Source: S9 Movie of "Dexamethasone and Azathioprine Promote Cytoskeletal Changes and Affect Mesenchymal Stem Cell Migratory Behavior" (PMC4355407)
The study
The authors culture mesenchymal stem cells (MSCs) from human term chorionic membrane with azathioprine (1 µM) or dexamethasone (10 µM), drugs used for inflammatory bowel disease, for 24 h or 7 days, and examine viability, nuclear shape, cell shape, actin and adhesions, and movement.

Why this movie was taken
It is the 24 h dexamethasone condition of the migration assay; control, vehicle and other drug conditions are in separate movies. After treatment, cells were detached, replated on fibronectin-coated glass-bottomed dishes for 1 h, then filmed. Single panel, phase contrast, 10x objective, no fluorescence. The coloured dots and lines are overlays that appear to be tracks of individual cells; the paper does not explain their colours in the movie. 121 frames, 10 min apart, 20 h in total; the printed clock runs from 01:00 to 21:00 (apparently hours:minutes; its zero point is not stated). No scale bar.

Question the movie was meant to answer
How do individual MSCs move over 20 h after 24 h of dexamethasone treatment: how fast, how far and along what paths?

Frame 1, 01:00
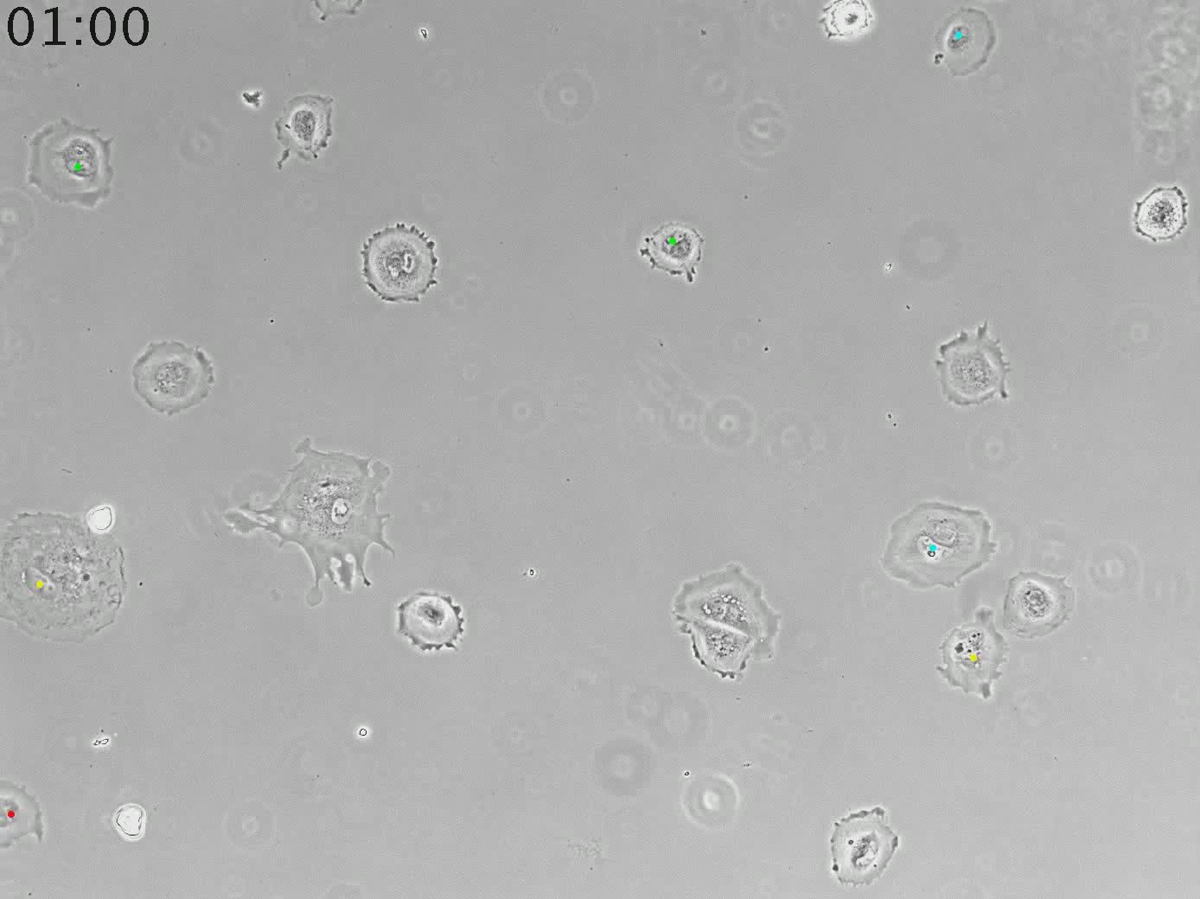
These mesenchymal stem cells from chorionic membrane are re-establishing adhesion after being detached and replated on fibronectin. In adherent cells generally, integrins bind fibronectin and link it to actin: Arp2/3-driven polymerisation pushes out a thin lamella, new adhesions anchor it, and myosin II contraction pulls the body forward and frees the rear. Net travel requires breaking symmetry, so that one side leads. Dexamethasone acts through the glucocorticoid receptor, changing transcription, and in other cell types it can strengthen actin and adhesions, which could slow or steady movement. Tracking single cells over 20 h asks how fast, how far and how straight these cells move after 24 h of drug; without the control movie, no drug effect can be read from this one alone.

At present most cells are spread in all directions but unpolarised: discs with a granular, organelle-rich centre, a flat surrounding lamella and a scalloped edge, probably small ruffles or retracting protrusions. Spreading is uneven. A few cells are still compact and phase-bright, while one is large and multi-pointed, with tapering extensions that suggest anchored, contractile corners. Cells are sparse, so most will start out free of contact, though one pair abuts. The tracks are only starting points, so no movement can yet be judged.

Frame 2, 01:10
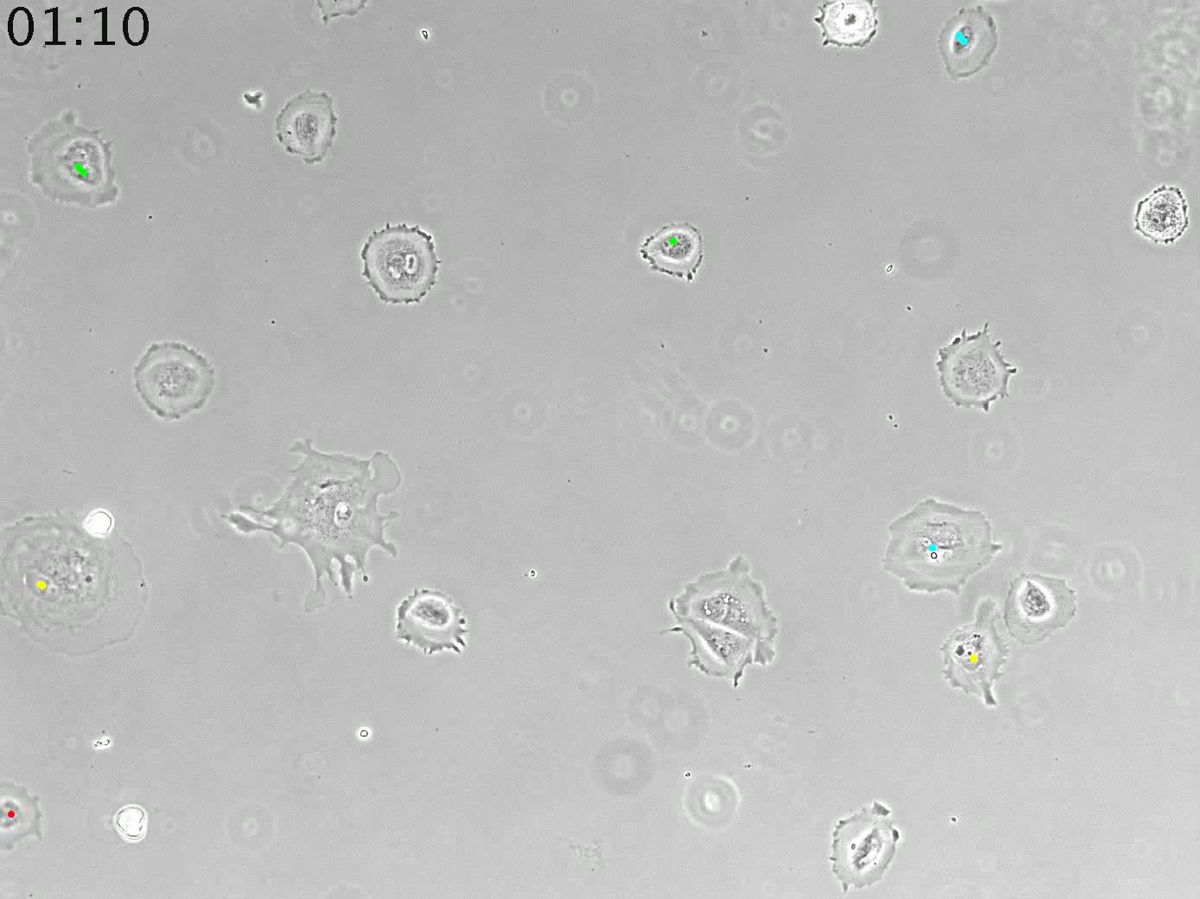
Protrusion is becoming local in some cells while their bodies stay put, an early step toward polarity. The largest cell has pushed a broad, very thin lamella past its former ruffled margin on its free side, yet its granular centre has barely moved. That fits a burst of branched actin assembly gaining ground on fresh fibronectin; whether adhesions will hold it is not yet clear. The multi-pointed cell has similarly widened one corner into a rounded lobe, while its other extensions mostly hold.

Retraction is also under way: a cell near the top has drawn in its short tail and smoothed into an oval, probably as adhesions there let go under myosin tension. In the loose group of three, the lowest cell has lengthened a process alongside its neighbour, close to contact.

Several disc-shaped cells only rearranged their marginal ruffles and remain unpolarised. Tracked cells have moved only a tiny step, so these shape changes are not yet migration.

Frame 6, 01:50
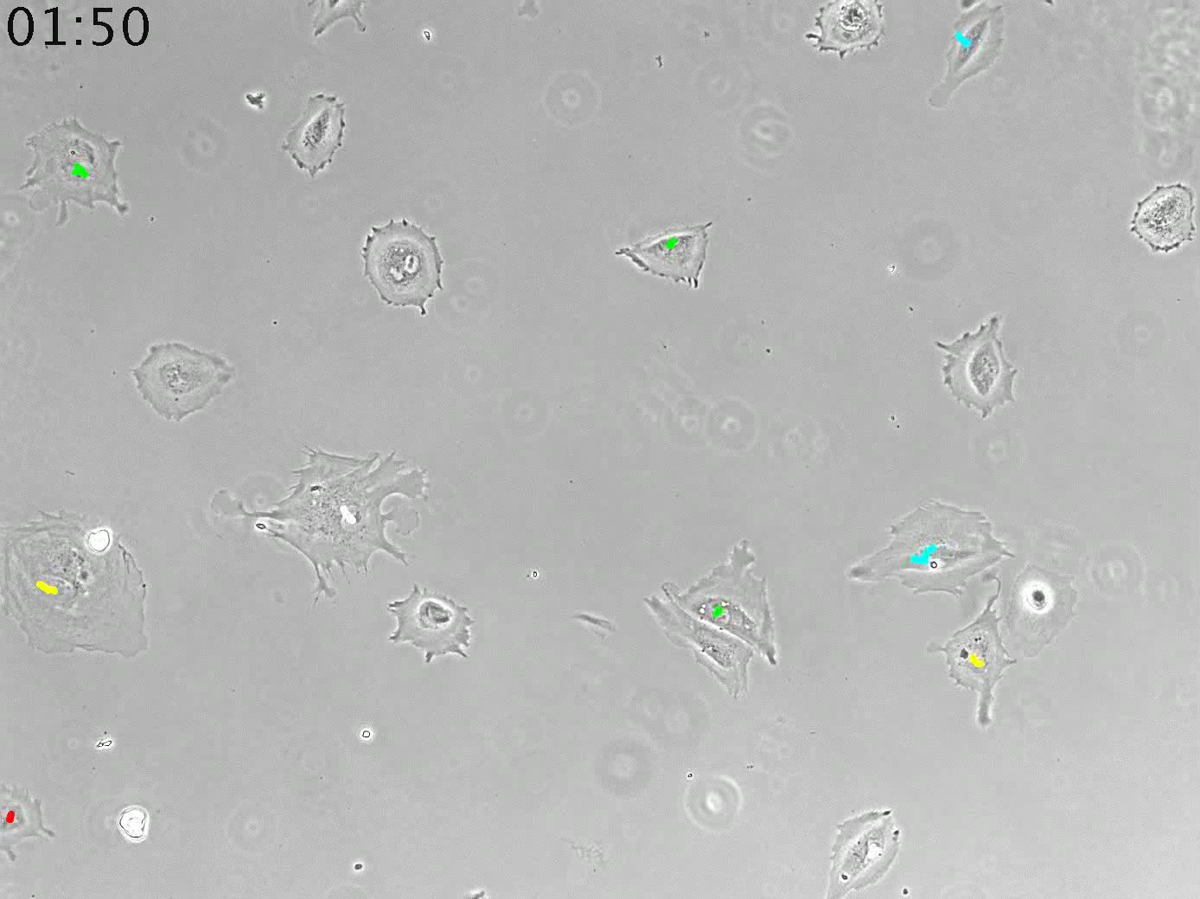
Symmetry is now breaking across much of the population: adhesion is apparently concentrating at a few corners while the edges between them pull in, turning discs into spindles, triangles and stars. That fits actin bundles and myosin II tension forming between anchored points, though neither is visible here. The small tracked cell has become a sharp-cornered triangle, and the cell that lost its tail near the top has grown a long new process from the same end, so that retraction was not a lasting choice of rear.

The clearest link between protrusion and movement is in the largest cell of the group of three. It drew out a tapering extension on its free side, briefly extended and then shortened a process on the opposite side, and its track shifts modestly toward the extension. Its lower neighbour is stretching at both ends, which probably limits its travel. The third member does something different: its flat lamella stays spread, but its centre has drawn up into a compact, dark mound with a bright halo, perhaps a transient contraction or an approach to mitosis.

The touching pair elongates along the shared border without separating. The largest cell's new lamella has held. One prominent disc remains unpolarised.

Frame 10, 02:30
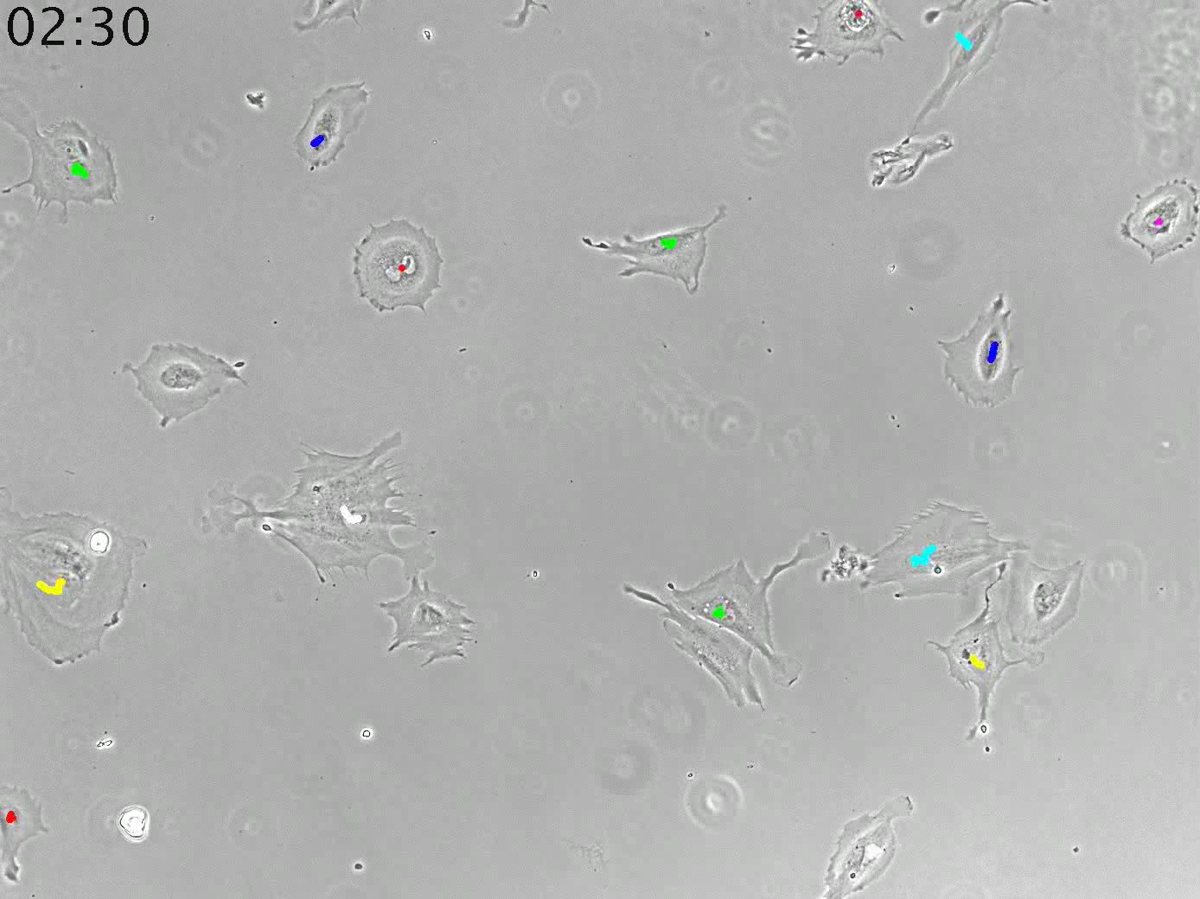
Polarity is strengthening, but protrusion still runs ahead of migration: cells throw out long processes while most tracked bodies barely shift. In the touching pair, the upper cell withdraws one blunt lobe, then sends a neighbouring one out as a long arm with a paddle-like tip, while its partner sharpens a process at the opposite end. Competing fronts, probably with actin assembly shifting between corners, would pull against each other and explain why the track hardly moves. The cell near the top is similarly drawn into a thin spindle, stretched from both ends.

In the group of three, the cell whose centre had rounded up flattens again from about 02:10 into a polygon with a visible nucleus, and it now touches its lower neighbour. It stayed a single cell, so the rounding was not a completed division; a passing contraction of an already spread cell is more likely, though its trigger is not visible.

The largest cell's lamella did not fully hold: part of its free margin has pulled back, consistent with weak or short-lived adhesions. The multi-pointed cell has swapped lobes for fingers and extends one toward a small neighbour. The prominent disc remains unpolarised.

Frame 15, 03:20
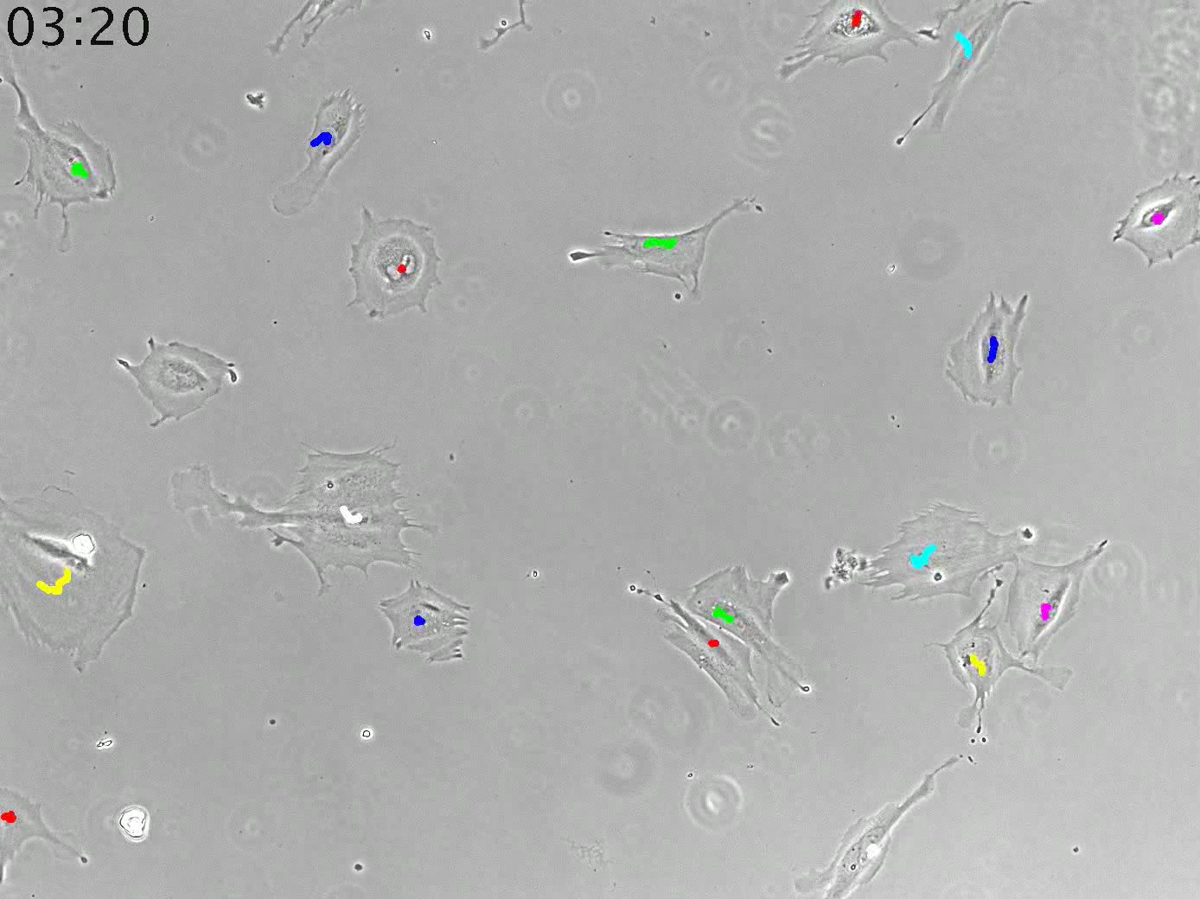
Protrusion now looks competitive: cells keep one or two arms and give up others, while their bodies still barely travel. The multi-pointed cell's finger reached its small neighbour, then was withdrawn within about 20 minutes. On its far side, a long process briefly collapsed at the tip, then re-formed a broad, thin fan that persists. This could be contact inhibition of locomotion, with actin assembly shifting away from the touched edge, but fingers without contacts also retract, so one event cannot prove it.

In the touching pair, the upper cell has shortened its paddle-tipped arm and lengthened the opposite end, so both cells now lie elongated side by side. The cell in the group of three that had briefly rounded is now a spindle, and the cell at the lower edge has drawn out a long process. The largest cell has rebuilt its lost margin as a smooth lamella, showing cycles rather than steady advance.

The prominent disc is only now sprouting small points. Several tracks began late, so their lengths are not comparable.

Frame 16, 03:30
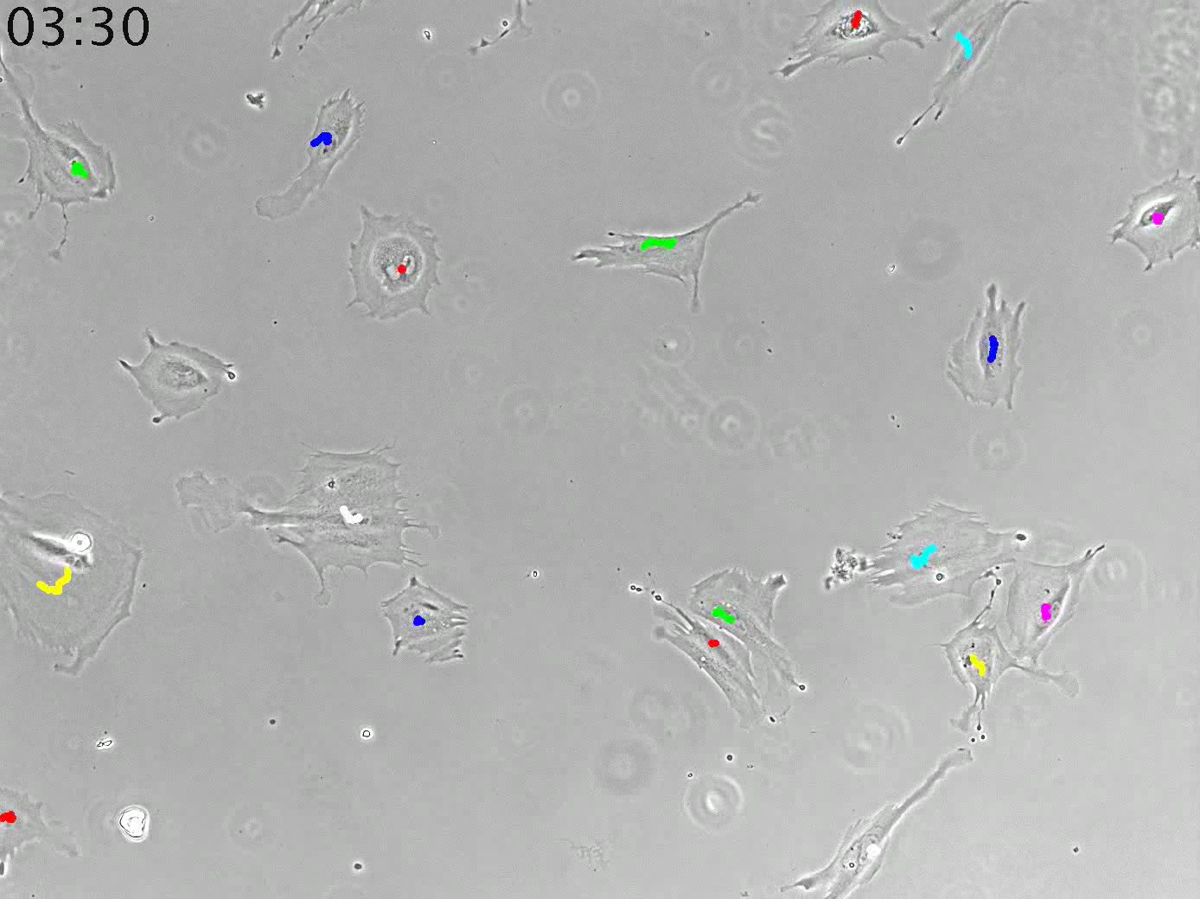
Over these ten minutes the cells keep probing with their ends while the bodies hold: tracks barely lengthen, so protrusion is still not coupled to travel. The cell at the lower edge shows this best. Its long process has advanced slightly, and its narrow tip has broadened into a blunt paddle close to the lowest cell of the group of three, while its opposite end has also drawn out. Branched actin is probably assembling at the tip, but with both ends extending, no rear is yet giving way.

In that group, the largest cell pushes a smooth, thin lobe from its underside between ruffled edges, so even a spread cell can restart protrusion locally. The cell near the top lengthens and bends its process. The multi-pointed cell's fan persists, though its neck has thinned, perhaps under tension. The prominent disc stays unpolarised, its small points no more developed.

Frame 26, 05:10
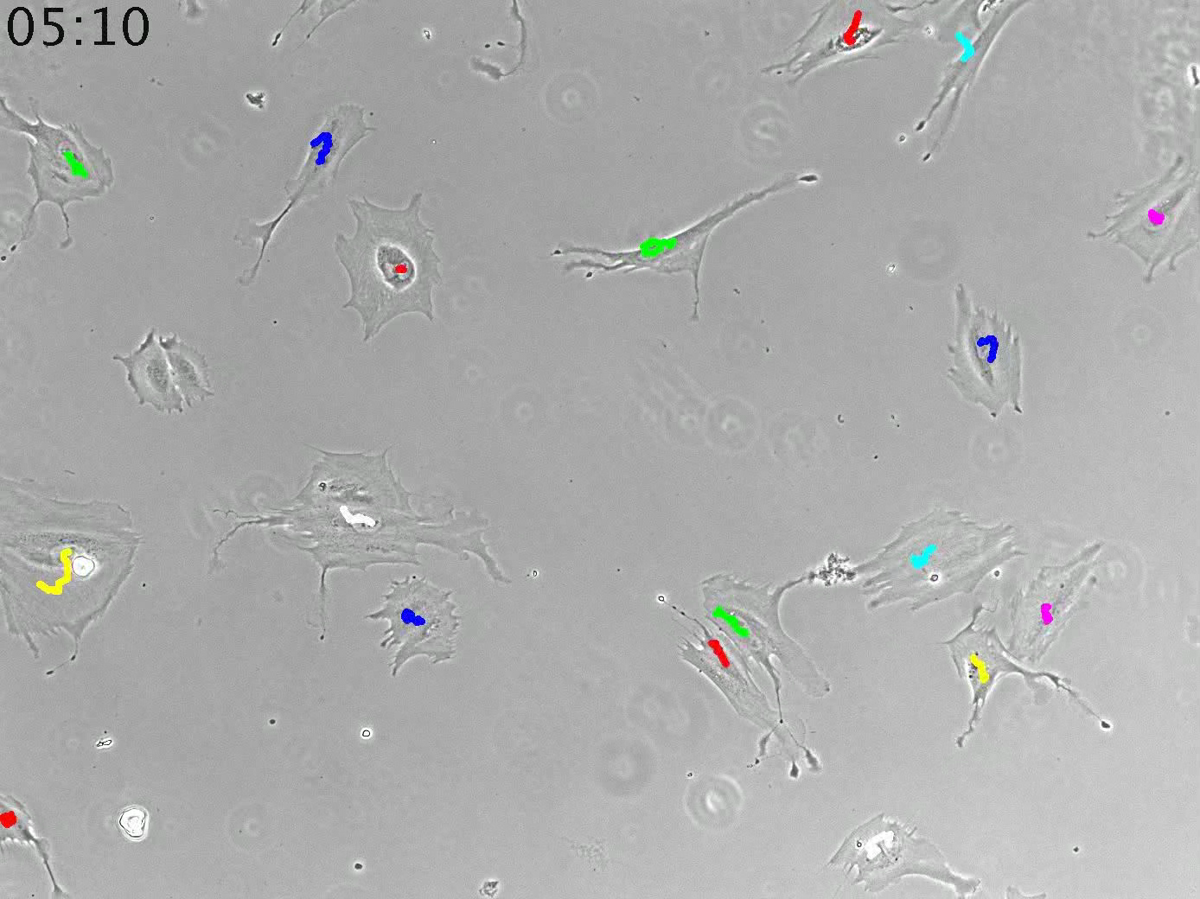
One untracked cell on the left has divided, so dexamethasone at this dose does not block mitosis in every cell. It withdrew its processes over about an hour, rounded up with fine fibres around its margin, and within 20 minutes of chromosomes apparently separating became two abutting daughters, already flattening within the mother's footprint. Those fibres are probably retraction fibres. In other adherent cells, such fibres keep mitotic cells anchored and guide respreading.

Elsewhere, fronts are switching. The multi-pointed cell's fan has collapsed into a thin branched strand, so its persistence was temporary; a lobe grew on the opposite side and became a long arm. The cell at the lower edge withdrew its long process after its tip came close to its neighbour and now extends away, consistent with contact inhibition.

The touching pair now shows modest travel, both tracks lengthening along their shared axis. The prominent disc has finally become angular, with concave edges between corners, yet its body barely moves.

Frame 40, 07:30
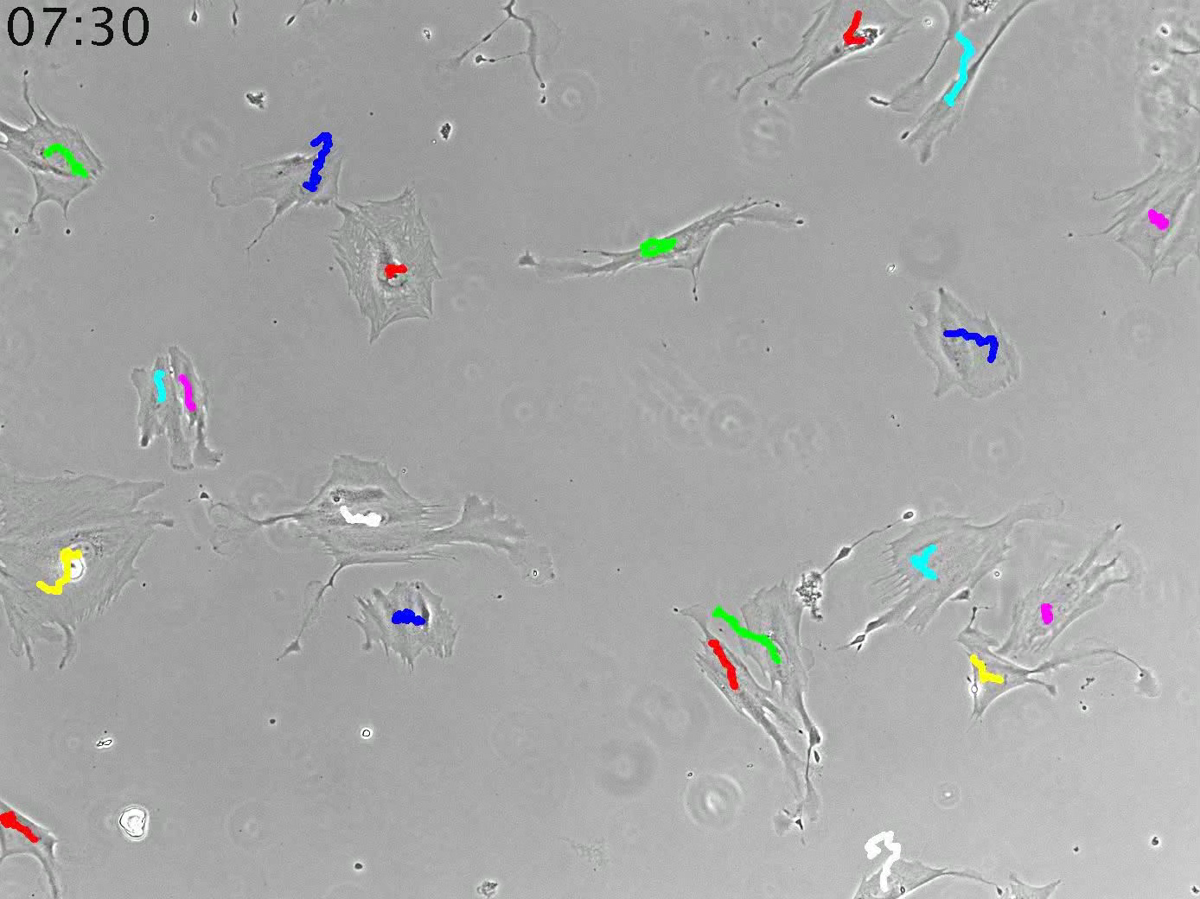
Protrusion is now coupled to travel in a subset of cells, mainly those in which one end dominates. The upper cell of the touching pair and the elongated cell at the upper right both move along their long axes. The cell near the prominent disc follows its long process, then shortens it and opens a broad side lamella away from the disc; contact with the disc may contribute, but is not clear. By contrast, the spindle stretched between opposite ends keeps its body in place, fitting balanced traction.

The daughters recover from mitosis quickly: within about an hour both send processes the same way, and their bodies shift modestly while staying side by side. Their shared orientation could reflect continued contact or inherited adhesion cues.

The disc's raised centre flattens, but its many corners persist without travel. The multi-pointed cell broadens its long arm into a fan, yet also rebuilds the opposite tip, so it still barely moves. The lower-edge cell continues away from its neighbours.

